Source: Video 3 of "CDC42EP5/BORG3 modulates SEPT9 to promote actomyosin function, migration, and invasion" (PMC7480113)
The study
The authors test what Borg proteins, which bind septins, do in the actin cytoskeleton, migration and invasion of cancer cells, mainly in the mouse melanoma line 690.cl2.

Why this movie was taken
It is part of the description of where Cdc42ep5 sits in cells on stiff, flat surfaces. A living, otherwise untreated 690.cl2 cell on glass expresses GFP-Cdc42ep5 (green) and LIFEACT-RFP, which labels F-actin (magenta; the methods call it MARS-LifeAct). Imaging was by TIRF, which shows mainly the underside of the cell, one image per second for 60 s; the file repeats frames (215 frames, about 60 distinct). The display has a white background. Left: whole cell, merged. Right: magnified peripheral (top row) and perinuclear (bottom row) regions, each as merge, LIFEACT alone and Cdc42ep5 alone; in the single channels darker means more signal. No scale bar or clock is visible.

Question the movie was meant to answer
How is Cdc42ep5 distributed relative to F-actin in the peripheral and perinuclear regions, and how, if at all, do the two signals change over one minute?

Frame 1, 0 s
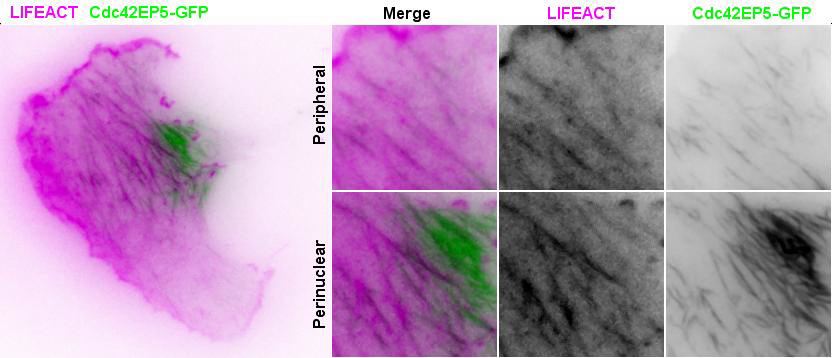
This melanoma cell is spread on glass and builds two linked systems on its underside: an actin network that pushes and pulls, and filaments carrying Cdc42ep5. Borg proteins bind septins, GTPases that polymerise into filaments and can associate with actin bundles, and Cdc42 binding is known to regulate Borgs. Septins are not labelled here, so a septin scaffold beneath the Cdc42ep5 filaments is an inference.

The cell looks polarised. LIFEACT is rich along a broad, ruffled convex margin, probably a lamellipodium built by branched actin assembly, while straight actin bundles run from behind it toward the cell body on the concave side. One frame cannot show whether the cell is migrating.

Cdc42ep5 is distributed very differently from total F-actin. It is almost absent from the ruffled edge. In the periphery it forms sparse, faint, thin streaks parallel to the actin fibres, and near the nucleus it gathers into a dense weave of filaments. Some of these follow actin bundles, but the densest patch lies where LIFEACT is comparatively modest, and nearby short filaments are bent or, in one case, apparently looped. Cdc42ep5 therefore marks only a subset of actin and may also form structures with little actin. The next minute tests whether the two move and turn over together.

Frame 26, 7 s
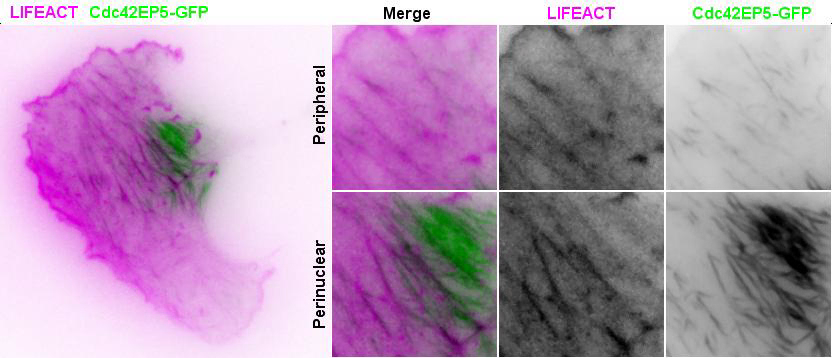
Over these seconds the cell remodels actin faster than it reorganises Cdc42ep5. The convex margin draws inward step by step, and its thick LIFEACT accumulations thin out. The front is therefore retracting or its ruffles are lifting out of the TIRF field, so the broad edge is not steadily protruding here.

Behind it, LIFEACT bundles shift and change intensity, and near the nucleus a few sharper, converging lines stand out. Myosin-driven sliding or bundling could do this, though neither is shown. A compact actin patch also appears from about 4-5 s and intensifies near the concave edge, with no matching Cdc42ep5, suggesting that new F-actin does not promptly recruit it.

The dense perinuclear Cdc42ep5 weave persists, while its surrounding filaments bend modestly. These filaments and the actin lines near them also creep together toward the convex margin, by similar small distances, so the two systems may be coupled or carried by one flow. Peripheral streaks stay sparse, with small changes in position and contrast. Cdc42ep5 probably sits on a filament scaffold, perhaps septin, whose pattern outlasts that of the actin around it; molecular exchange is not visible here, and in other cells septin filaments exchange subunits while keeping their shape (PMC535351).

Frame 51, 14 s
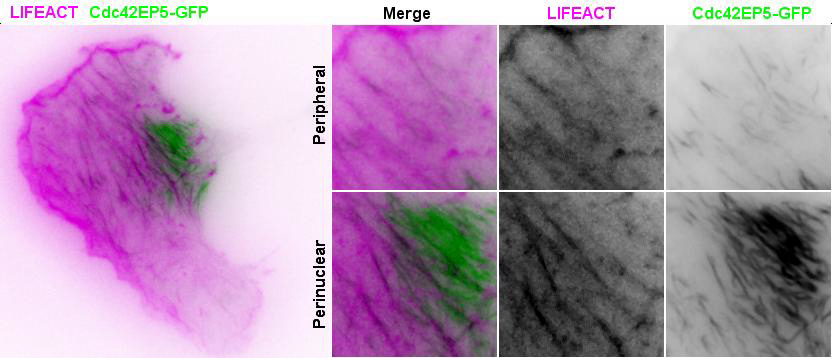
The cell now switches its convex margin from drawing in to pushing out. The lobed margin bulges forward and smooths into a continuous LIFEACT-rich rim, probably through renewed branched actin assembly, though ruffles settling back onto the glass would look similar. The earlier retraction was therefore one phase of a fluctuating edge. Cdc42ep5 stays absent from this rim.

The compact actin patch at the concave edge changes shape within seconds: it thins by 8-11 s, sharpens into a bar at 12-13 s, then shrinks to a spot with a thin tail. Cdc42ep5 never joins it, which fits a small ruffle or edge fold.

Near the nucleus, the Cdc42ep5 weave loosens and fans outward, with more individual filaments resolved. It continues to slide sideways toward the convex margin together with the actin bundles there, including a thick bundle that ends at a V-shaped junction and the Cdc42ep5 filaments beside it. The matched movement suggests physical coupling or transport by one flow. Peripheral streaks remain sparse and largely in place while the actin bundles around them vary in intensity.

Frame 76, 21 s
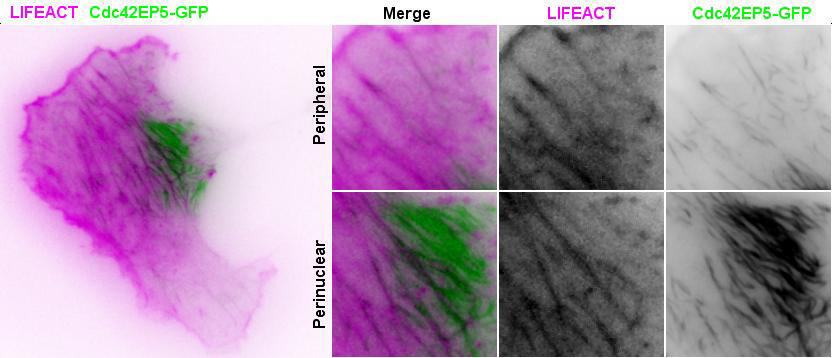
The cell now gathers actin into stronger bundles behind its margin, while the outward push ends. The rim thins and pulls in slightly. From about 18 s, fibres running inward from the edge thicken and sharpen, and LIFEACT rises broadly between them. Myosin-driven bundling, new assembly or closer contact with the glass could each do this; myosin is not shown.

A short peripheral Cdc42ep5 streak lies on one of these fibres, at the segment that darkens most. It was already there at 14 s and does not strengthen comparably, so this Cdc42ep5 site is steadier than the F-actin around it.

The actin patch at the concave edge, now lying farther into the cell, dims at 16 s, recovers at 18-19 s and is gone by 21 s, again without Cdc42ep5, like a flickering ruffle.

The perinuclear weave keeps opening into resolved, aligned filaments and keeps sliding toward the convex margin in step with the local actin bundles. More Cdc42ep5 filaments reach the border with the periphery by 21 s. This joint movement, with some settling into the TIRF field, seems likelier than rapid new assembly.

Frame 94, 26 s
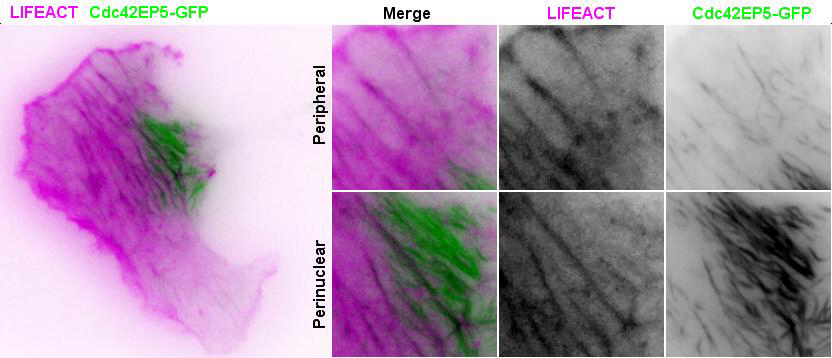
The cell now consolidates its perinuclear actin into fewer, straighter bundles, while Cdc42ep5 keeps a separate pattern. Several converging LIFEACT lines give way by about 22-24 s to one long, continuous bundle with a shorter neighbour, and both persist to 26 s. Lateral merging or straightening under tension could explain this, as could some fibres leaving the TIRF field; myosin and force are not shown.

Cdc42ep5 lines parts of these bundles, but the densest filaments still lie beside them, where LIFEACT is weak. The weave continues to separate into parallel filaments and moves sideways with the actin bundles, probably by rearrangement of existing structures. Near the concave edge, where the long bundle ends in a small actin junction, Cdc42ep5 filaments splay out in a branched cluster. The junction may anchor or gather both systems, though overlap does not prove attachment.

In the periphery, most Cdc42ep5 streaks stay in place, but the one on the strongest actin fibre starts to lengthen inward along it, as LIFEACT on the same stretch also rises. Cdc42ep5 could be extending along a maturing fibre, or the fibre may be settling closer to the glass. The convex margin makes only small shifts, still without Cdc42ep5.

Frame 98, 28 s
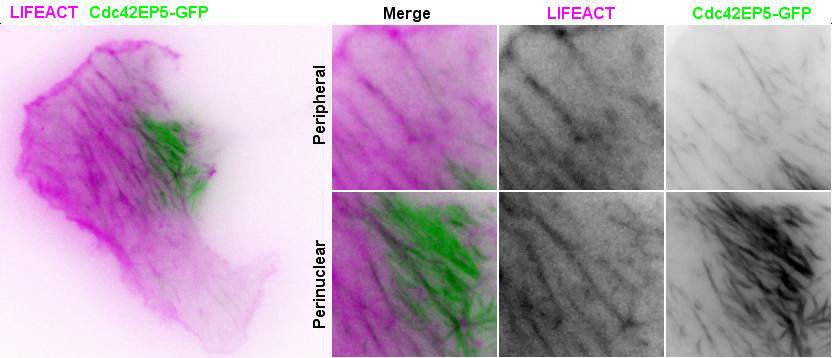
Over these two seconds the cell holds its architecture, and the two systems do not visibly part ways. LIFEACT dims by about a fifth at 27 s, but Cdc42ep5 dims less strongly in the same second and the haze outside the cell drops too. A change in focus or illumination therefore explains this better than sudden actin loss.

The long perinuclear bundle still runs to the junction near the concave edge; it looks slightly kinked at 27 s and nearly straight again at 28 s. Its shorter neighbour is fainter, partly through the general dimming. The Cdc42ep5 filaments beside them keep their alignment and branched cluster, with only small shifts.

In the periphery, the main fibres remain with small dense LIFEACT spots, one at the margin and one at a fibre's inner end. These could be attachment or crossing points, but no adhesion marker is present. The Cdc42ep5 streaks stay in place. Two seconds is too short to rank the stability of the two systems.

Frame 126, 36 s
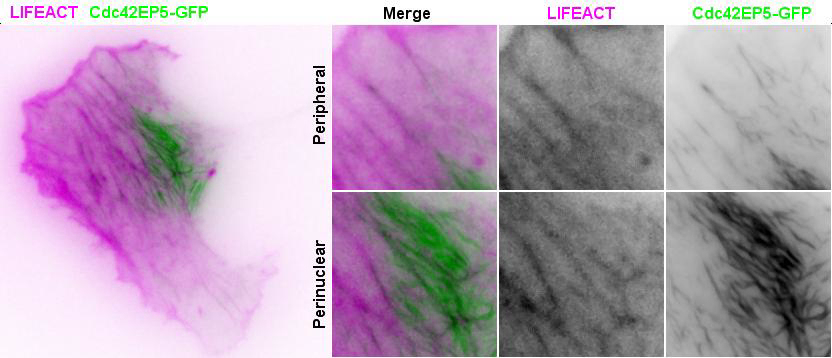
Near the nucleus, the cell's dominant actin bundle weakens while the Cdc42ep5 network persists and changes shape. The long LIFEACT bundle holds until about 32 s, then becomes faint and patchy by 36 s, and the junction at its end loses definition but stays visible. Disassembly, slackening or lifting from the glass could do this.

The Cdc42ep5 filaments draw into a narrower, more aligned band. A small ring-like gap opens within the densest part from about 29 s, is clearest at 31-32 s and narrows by 36 s. From about 34 s the branched cluster near the junction forms a conspicuous loop. Bending and sliding of existing filaments probably explain this better than new assembly. In other cells, septin filaments form rings when actin is disrupted and also where they lie apart from actin in moving cells (PMC535351), so released tension or loss of actin contact are possible causes here. The network is persistent but flexible.

The main peripheral Cdc42ep5 streaks stay in place as nearby actin fibres vary, while finer filaments closer to the nucleus bend and realign. A round actin spot appears near the concave edge at 35-36 s without matching Cdc42ep5. Meanwhile the lower flank of the convex margin retracts, and thin spikes begin to show along it, probably retraction fibres.

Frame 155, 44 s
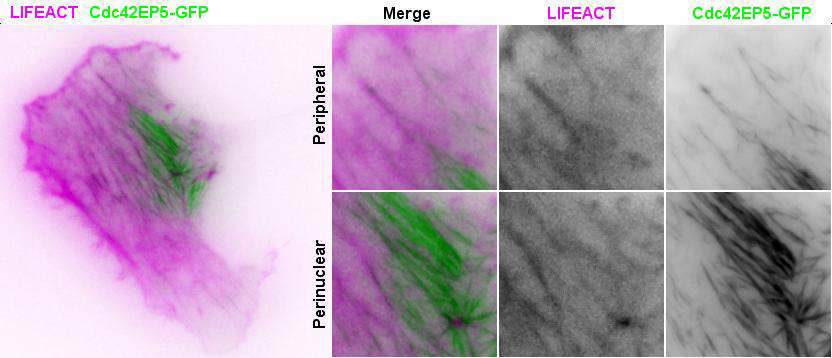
The cell now condenses a compact actin focus at the perinuclear junction, and Cdc42ep5 filaments reorganise around it. LIFEACT gathers there as a small, irregular cross by 38-40 s, then condenses into a dense spot by 43-44 s. Over the same seconds, the Cdc42ep5 loop opens and its filaments splay outward, so the cluster becomes star-shaped around the actin. Because the branched cluster was present before this condensation, existing filaments were probably pulled or reoriented rather than newly built. Local actomyosin contraction could do this, though myosin is not shown.

The denser Cdc42ep5 band straightens into closely parallel filaments and its internal gaps narrow, despite weak LIFEACT there. Tension could be returning, but filament-filament bundling is also possible.

Far from the nucleus, LIFEACT rises by about 40% in the cell's lower lobe from about 37 s, without a matching rise in Cdc42ep5. New actin assembly would fit better than simple settling onto the glass, which should raise both signals. The flank beside it keeps retracting and leaves more thin spikes, probably retraction fibres.

In the periphery, a separate actin spot peaks near 37 s and fades by 44 s without Cdc42ep5, while the main streaks stay largely in place. Cdc42ep5 therefore does not follow every actin accumulation, but its perinuclear filaments can reorganise together with one.

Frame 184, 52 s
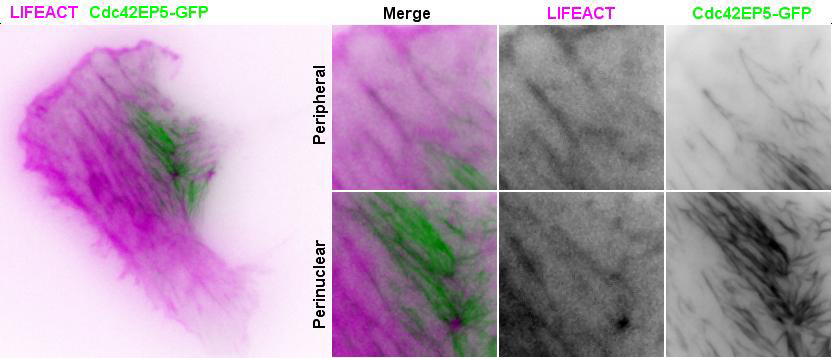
The F-actin rise that began in the lower lobe now spreads through the cell body toward the nucleus. LIFEACT climbs just behind the lobe from about 44 s, then in the body behind the convex margin, where broad, dense fibres stand by 52 s; near the nucleus it is still rising. The front crosses roughly a third of the cell's length in about 10 s. A travelling zone of actin assembly or contraction could do this. Progressive contact with the glass is possible, but Cdc42ep5 does not rise in proportion. At the opposite end of the convex margin, the rim pushes out again from about 48 s.

The perinuclear actin focus weakens around 47-49 s, then compacts again by 52 s. The Cdc42ep5 star stays centred on it throughout, so this arrangement outlasts fluctuations in the actin at its core and may be physically anchored there. A nearby actin bundle breaks into patches and shortens, yet the adjacent Cdc42ep5 filaments persist.

The dense Cdc42ep5 band loosens again, with gaps between filaments and a curved end near the star. Its straightening at 44 s was therefore temporary.

In the periphery, a second actin fibre sharpens from about 50 s, close to a Cdc42ep5 streak already present at 44 s and little changed. This again suggests that some Cdc42ep5 sites along fibres are steadier than their actin content.

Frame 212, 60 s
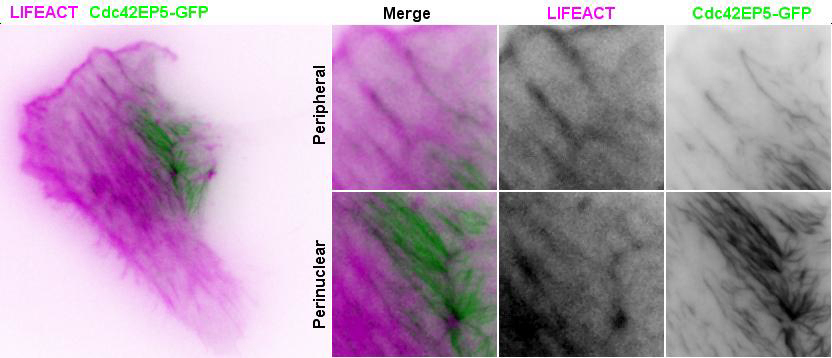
The cell pushes its convex margin out between the upper corners until about 54-56 s, then pulls it back, leaving a thinner, sharper LIFEACT rim by 60 s. The edge is therefore still cycling between protrusion and retraction. Actin stays dense in the body behind it, and the F-actin rise now reaches the nucleus. Contraction of the fibres inserted at the rim could tension the edge, though ruffle loss would also fit. The lower flank stays retracted, fringed with thin spikes.

Near the nucleus, the actin focus broadens slightly but persists, and a faint actin strand links it to a small branch point nearby, becoming clearer from about 52-53 s. By 57-60 s, Cdc42ep5 filaments that already projected from the end of the dense band gather near this branch point as a second, smaller cluster, while the first star remains. The adjacent band straightens again and loses its curved end, as if drawn toward these sites. Filament sliding and reorientation explain this more easily than new assembly.

In the periphery, two actin fibres thicken, with Cdc42ep5 streaks still on them; one streak fades slightly while the longer one becomes clearer.

Over the minute, Cdc42ep5 marks a few lasting sites on peripheral fibres and a dense, flexible perinuclear network. That network moves and reorganises with some actin structures without following total F-actin.

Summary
This melanoma cell combines a changing actin system with a persistent but flexible Cdc42ep5 filament network on its underside. Septins, known Borg partners, may scaffold that network but are not labelled.

The upper convex margin cycles: it draws in by 7 s, pushes out by 14 s, and is out again near 30 and 55 s. The lower flank retracts steadily from about 18 s and leaves spikes like retraction fibres. From 37 to 54 s a rise in LIFEACT spreads from the lower lobe toward the nucleus without a matching rise in Cdc42ep5. Cdc42ep5 is nearly absent from the rim and forms sparse streaks along inner fibres.

Near the nucleus, the Cdc42ep5 weave opens into aligned filaments by 14-28 s and slides toward the convex margin together with the local actin bundles. A long actin bundle stands out by 22-24 s and fades after 32 s, when a Cdc42ep5 loop appears. Actin condenses into a focus by 44 s with Cdc42ep5 filaments radiating around it, and a second cluster forms by 57-60 s. Bending and sliding, possibly driven by actomyosin, explain this better than wholesale new assembly.

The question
The movie answers the distribution part clearly for this cell. Cdc42ep5 forms sparse streaks along some peripheral fibres and a dense perinuclear filament network, while LIFEACT is widespread and strong at the Cdc42ep5-poor rim. The overlap is selective: the densest Cdc42ep5 lies where LIFEACT is modest.

It answers the dynamics only partly. Perinuclear actin and Cdc42ep5 move sideways by similar amounts, about a tenth of the magnified region's width in the first 27 s, more than the peripheral structures do. The perinuclear Cdc42ep5 pattern outlasts the actin pattern, but both reorganise. In the periphery, short-lived actin patches come and go without Cdc42ep5, yet over tens of seconds the fibre and streak patterns change to a similar degree. A general dimming of both signals at 27 s is probably focus or illumination. One cell, without bleaching recovery, cannot show molecular turnover, attachment or cause, and TIRF can mistake lifting for loss. In other cells septin filaments and rings exchange subunits within seconds to about a minute (PMC535351), so a lasting shape need not mean static molecules.

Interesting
Cdc42ep5 filaments form a star around an actin focus by 44 s, and it survives the focus weakening at 47-49 s. The focus may be a contractile or anchoring node. I am confident of the arrangement, not the mechanism. Imaging myosin and an adhesion marker, then inhibiting myosin or ablating the focus, would test this.

The densest Cdc42ep5 filaments lie where LIFEACT is weak, and nearby ones loop at 34-39 s as a neighbouring bundle fades, then open. Septin2 rings lacking actin open and close in moving cells (PMC535351). Confidence is moderate for low actin, since LIFEACT can miss some filaments, and low for released tension. Septin co-imaging, phalloidin and a septin-binding mutant would help.

A peripheral Cdc42ep5 streak lengthens along its actin fibre between about 20 and 30 s as LIFEACT there strengthens. Cdc42ep5 may extend along, or stabilise, maturing fibres, but closer contact with the glass is possible. Confidence is low. Combined TIRF and confocal imaging, and fibre lifetimes after Cdc42ep5 depletion, would distinguish these.

The LIFEACT rise crosses more than a third of the cell's length in about 10 s. It may be an actin assembly or contraction wave; a membrane marker would rule contact in or out.

